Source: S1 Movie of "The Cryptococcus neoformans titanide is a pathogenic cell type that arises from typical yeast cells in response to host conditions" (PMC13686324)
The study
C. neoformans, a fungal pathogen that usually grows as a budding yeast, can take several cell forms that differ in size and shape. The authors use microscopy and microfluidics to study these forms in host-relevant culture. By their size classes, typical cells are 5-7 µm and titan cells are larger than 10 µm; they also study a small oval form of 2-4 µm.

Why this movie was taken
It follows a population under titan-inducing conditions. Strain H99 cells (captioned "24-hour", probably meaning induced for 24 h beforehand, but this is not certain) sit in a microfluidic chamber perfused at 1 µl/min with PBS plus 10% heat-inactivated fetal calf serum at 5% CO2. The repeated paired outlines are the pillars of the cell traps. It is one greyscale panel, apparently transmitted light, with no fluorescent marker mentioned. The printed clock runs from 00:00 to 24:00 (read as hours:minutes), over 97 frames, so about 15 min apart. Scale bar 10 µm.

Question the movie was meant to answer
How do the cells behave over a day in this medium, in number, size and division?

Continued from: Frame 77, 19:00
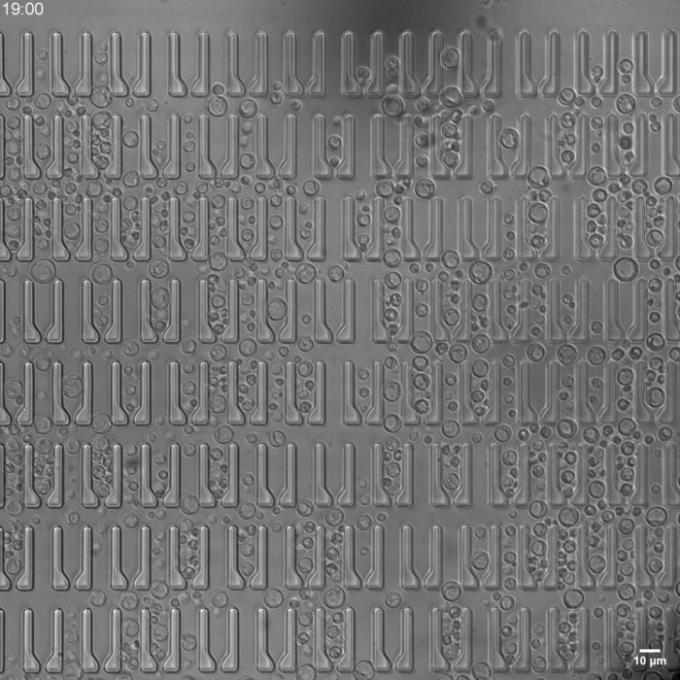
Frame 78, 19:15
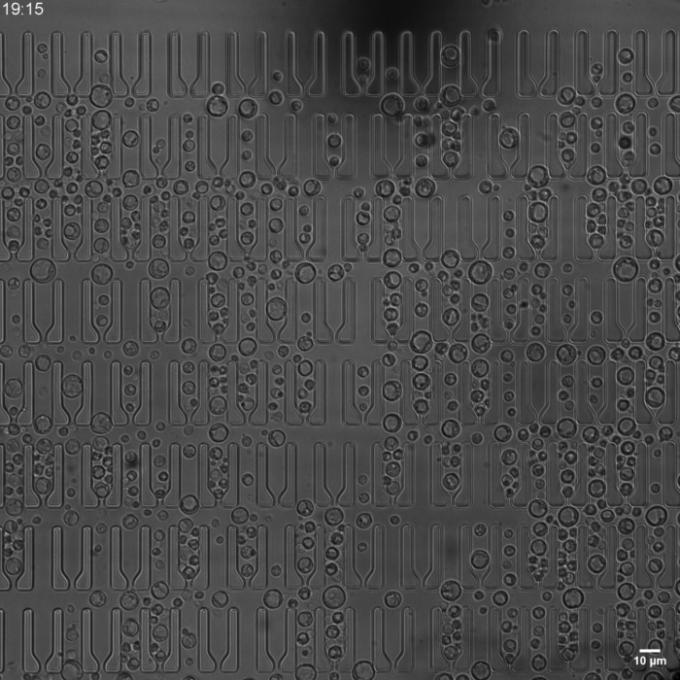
The population is essentially unchanged over these 15 minutes. The return of sharper focus shows that the pale cells at 19:00 are intact, supporting the earlier reading of a focal shift, not lysis. Their walls are continuous and their interiors structured; rounded compartments in the larger cells could be vacuoles, though transmitted light cannot confirm this.

The two fourth-row cells of about 12 µm still show no bud in this better view, so a faint bud missed at 19:00 is less likely. Each has now been unbudded for about two hours since its last probable daughter. They are not lysed, and a gap of this length has already ended in a new bud in one of them, so a slow cycle is likelier than arrest. Nearby, several cells of about 10 µm also lack obvious buds, but one well-focused frame cannot show how long each has been unbudded.

The second-row mouth mother keeps the body against her upper edge, now about 5 µm, which favours a bud near separation. Apparent growth since 19:00 cannot be separated from the focus change. Another second-row mother of about 9 µm shows a tiny new bud, her fourth.

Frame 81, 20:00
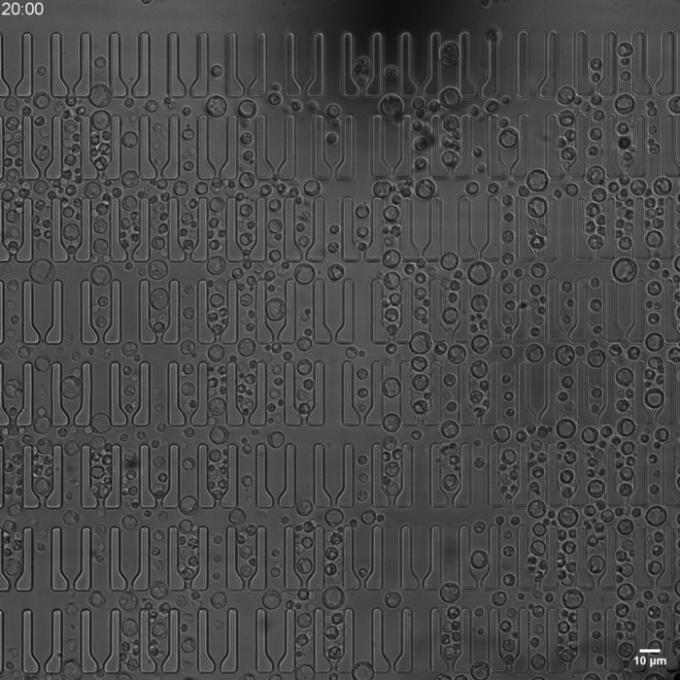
A titan-borderline mother has probably completed another budding cycle, so cell size and unbudded time remain only loosely linked. The 10 µm cell at a left second-row mouth, which carried a bud of about 5 µm at 19:15, shows a clear gap between herself and a similar small cell above by 19:30. If this is her daughter, bud appearance to separation took about 1 h, much like smaller mothers. Its persistence through perfusion supports the bud reading over a drifting cell. Her size barely changes, consistent with growth going mainly to the daughter.

Two more second-row mothers are mid-cycle. One of about 9 µm enlarges the bud begun at 19:15. One of about 10 µm at a right-hand mouth has a small body at her lower edge that reaches about 4-5 µm by 20:00. By contrast, the two fourth-row cells of about 12 µm still show no clear bud, about 2.75 h after their last probable daughters; softer focus at left could hide a tiny one.

Near mid-field, a second-row cell moves abruptly from its trap to the mouth by 19:30, then gains a small body underneath by 20:00, possibly a bud. Small cells stacking in the gap one row below are probably arrivals, not local births.

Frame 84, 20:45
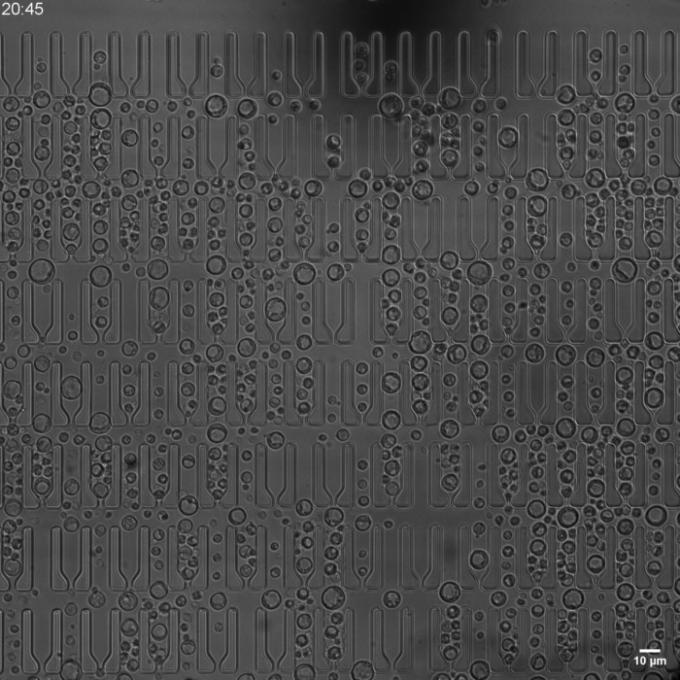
Local budding and flow are both adding small cells, and one of the largest resting cells has probably started a new bud. Beneath the left fourth-row cell of about 12 µm, a tiny faint body appears just inside her trap at 20:30 and is larger by 20:45, close to her lower edge. That would end an unbudded phase of more than three hours, during which her size had nearly levelled off. A flow-borne cell is possible, but she sits over the trap entrance and the body enlarges in place. Her right-hand counterpart still has no clear bud 3.5 h after her last daughter separated.

A second-row mouth mother of about 10 µm, right of mid-field, releases a daughter of about 5 µm by 20:30. Small bodies also lie in the trap just below her, between two larger residents. They are crowded there from 20:00, so their parent is uncertain.

My possible mid-field second-row bud at 20:00 was probably a separate cell: it lay well clear of the mouth cell, and both moved deeper by 20:15, where they now touch. Flow also fills a nearby second-row column by 20:30, too abruptly for births, and removes a large top-row cell.

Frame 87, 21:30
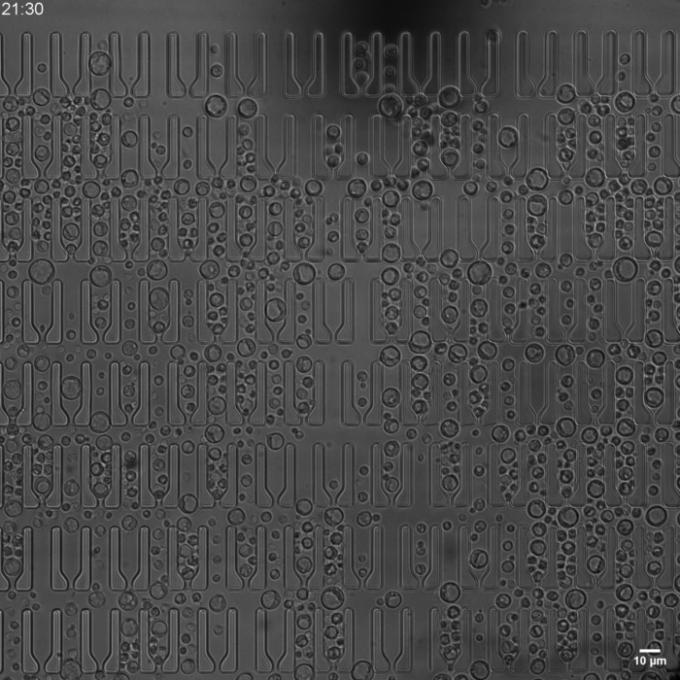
Budding spans the size range again, because both tracked titan-sized cells now carry probable buds. Beneath the left 12 µm cell, the body first seen at 20:30 grows to about 4 µm by 21:30 and stays near her lower edge. Beside her right-hand counterpart, a small body becomes distinct at 21:15 and is clearly larger at 21:30, after an unbudded gap of nearly four hours. A second-row mouth mother of about 10.5 µm also starts a new bud at 21:00, about half an hour after losing the last. These cells were slow, not arrested.

In a third-row trap just left of mid-field, the upper of two small residents gains a tiny body at its side by 21:00. This body persists to 21:30, so it is probably a bud. Directly upstream, a small body becomes distinct between two second-row residents as they spread apart, a likely birth too, though a shifted cell is possible.

Several cells move upstream by 21:00, including one from the channel below row two into the passage above, and a fifth-row cell of about 9-10 µm that reaches the passage mouth. A small body also rises through the outlet of the left cell's trap. This fits the brief backflow suggested at 18:15. By 21:15 a group between the top two rows is gone, again washout.

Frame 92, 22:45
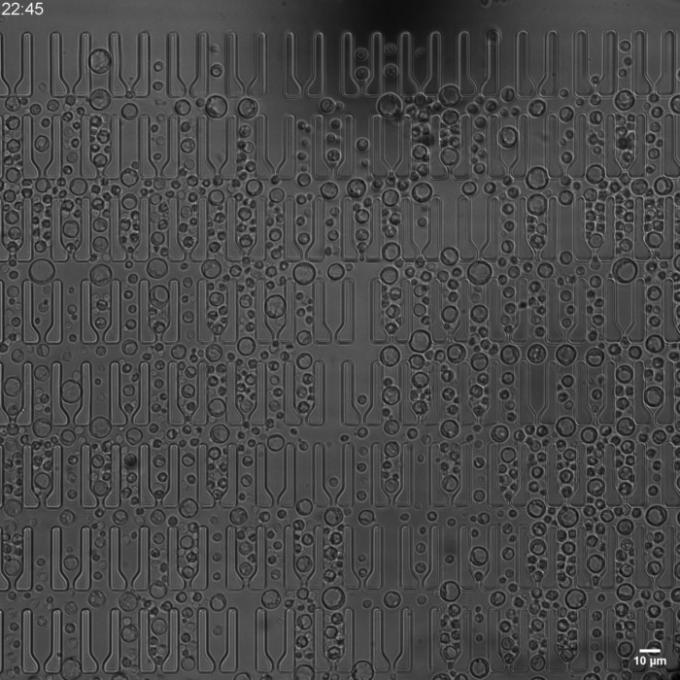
The population continues to bud, now with titan-sized mothers clearly taking part. The left 12 µm cell's probable daughter drops away from her lower edge by 21:45 and lies free inside the trap. A new faint body is visible at her edge by 22:30 and is larger at 22:45. Her right-hand counterpart carries her bud, about 4 µm across, until 22:00. It is gone by 22:15, and a fresh small body appears at the same place by 22:45. Both therefore rebud within about 0.5-0.75 h, much faster than their previous gaps of three hours or more.

At a third-row mouth just right of mid-field, a mother of about 9-10 µm does the same. A body at her lower edge lies free inside the otherwise empty trap by 21:45 and stays there, and another is visible at her edge from 22:30. The stable size of the titan-sized cells suggests that their own enlargement has slowed while material now goes into daughters.

Flow fills a mid-field second-row passage with small cells by 21:45, and between 22:30 and 22:45 clears or rearranges several upper-row groups, so net numbers still underestimate births.

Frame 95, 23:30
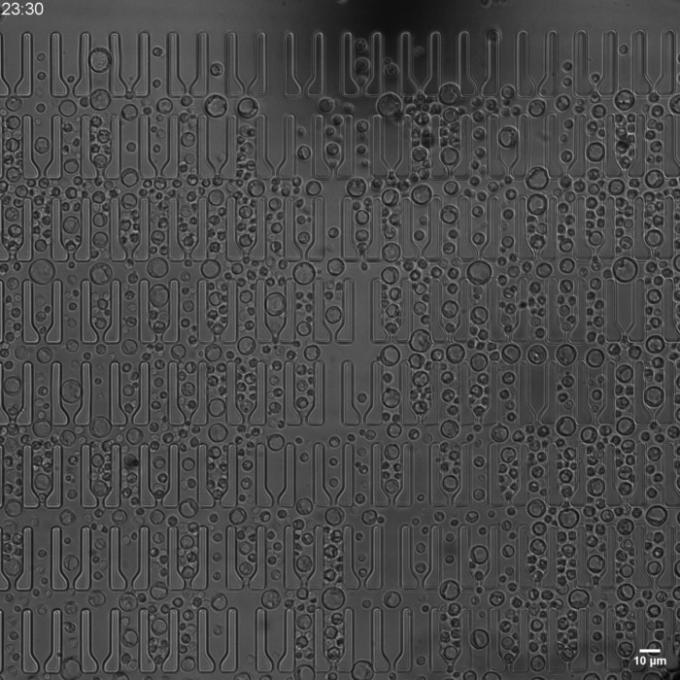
Flow and budding both change the field, and several large mothers finish a further cycle. The left 12 µm cell's faint bud enlarges until 23:00 and is gone from her edge by 23:15, probably another daughter released into her trap. The right-hand cell's bud keeps growing against her wall, to about 4 µm at 23:30. At the third-row mouth right of mid-field, the body at the mother's lower edge enlarges to 23:00. By 23:15 it lies free beneath her, while the earlier daughter sits deeper in the trap. Two successive daughters in a trap blocked by their mother support my 22:45 birth reading. The left and third-row releases fall in the same 15 minutes, so a pulse of flow may have helped to dislodge daughters that were ready.

Elsewhere arrivals dominate. By 23:15 an empty fourth-row trap near mid-field holds a cell of about 8 µm with smaller ones above it, far too large to be a newborn. A neighbouring third-row trap and passage fill similarly abruptly.

At another third-row trap, a body of about 3 µm that was in the narrow outlet lies just beyond it from 23:00. It probably squeezed through, supporting loss of the smallest progeny by this route; its size alone does not distinguish a young daughter from the oval form.

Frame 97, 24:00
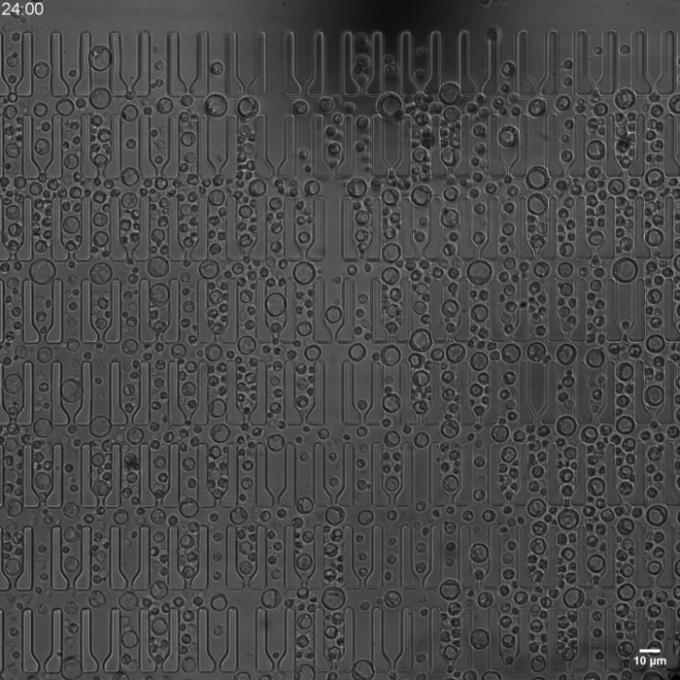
The population ends the day still mixed: many small progeny surround a minority of enlarged cells that continue to bud. The right-hand fourth-row cell, about 11.6 µm across, keeps her bud in contact at 23:45. By 24:00 it sits clear of her, about 1.25 h after it appeared and her second daughter in under two hours. The left 12 µm cell remains intact and shows no new bud, less than an hour after her last probable daughter.

Flow causes the other main changes. A mid-field cell of about 8 µm leaves its fourth-row mouth after 23:45, and one of similar size sits a row below by 24:00, probably the same cell carried down through the gap. Small cells enter the passage beside its old position. A body of about 4 µm sits deep in the formerly empty trap below the right-hand cell. It lies far from her wall and her tracked buds grew on another side, so entry by flow is likelier than birth.

Across the day, crowding and maximum size both rose, the latter from about 8 to 12 µm, and mothers of 9-12 µm budded repeatedly. Titan-range size and division therefore coexist here, although ploidy is unseen and flow prevents a reliable birth count.

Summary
*Cryptococcus neoformans* grows here by enlarging the mother and by polarising wall growth into buds; perfusion then retains, moves or removes the progeny. At 00:00 the population was sparse, mostly 4-6 µm with a maximum near 8 µm. Modest growth dominated for three hours, with a first clear bud at 02:30 and widespread budding from about 03:30. Single mothers then released daughters about every 1.25-1.5 h while barely changing size.

From about 06:00 a minority enlarged without a visible bud. One fourth-row cell grew from about 6 µm at 06:00 to 9 µm at 11:00, then budded. She moved to her trap mouth at 14:00 and is the right-hand titan-sized cell followed to the end, levelling off near 11.6 µm. She lost daughters at about 12:45, 14:15, 17:15, 22:15 and 24:00. The left 12 µm cell also budded: faint, poorly focused bodies grew at her edge and left it at about 11:00, 15:30, 17:15, 21:45 and 23:15. By 24:00 small progeny crowded most of the field around scattered large mothers, with no obvious lysis.

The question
The movie answers this partly. Number rises about tenfold, from roughly 90 cells in view to roughly 1,000. Budding contributes, best shown at 06:00-07:00 and 11:30-14:15, but flow prevents a birth rate. Sizes spread in both directions: the maximum rises from about 8 to 12 µm, with about 15 cells at or above 10 µm by 24:00, while most cells are then 5 µm or smaller. Mothers of 10-12 µm divide repeatedly, so titan-range size and budding coexist. Ploidy, and whether the small cells are young daughters or the oval form, remain unseen. Without a control medium, the behaviour cannot be attributed to titan induction.

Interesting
1. *Bud growth takes a steady time; the wait between buds does not.* In both titan-sized cells each bud took about 1-1.25 h from first sight to separation, but unbudded gaps ranged from about 0.25 to nearly 4 h. A 9 µm second-row mother budded at about 2 h intervals from 13:30, then showed no bud from 20:30 onward. Control may therefore act before bud emergence. In other work stressed cells can replicate DNA and wait unbudded in G2 (PMC8510536); ageing or hidden buds could also explain the gaps. Confidence is moderate for the pattern, low for cause. Test with a nuclear reporter, a septin marker and z-stacks.

2. *Stacked cells keep gaps.* At 12:15 many neighbours sit about 2 µm apart, and several lie clear of the funnel walls. An unseen capsule could space them. It could also explain part of their rise in the funnels, and makes gaps weaker evidence of septation. Confidence is moderate. Test with anti-capsule antibody and an acapsular mutant.

3. *Small cells accumulate beside large ones.* Daughters may stay small, or continual births and flow may replenish young cells. Earlier in vitro work describes oval, thin-walled 2-4 µm cells in titan-inducing culture (PMC5959070), but wall thickness cannot be seen here. Confidence is low. Test by pulse-labelling mother walls and tracking unlabelled daughters' size, shape and DNA content.

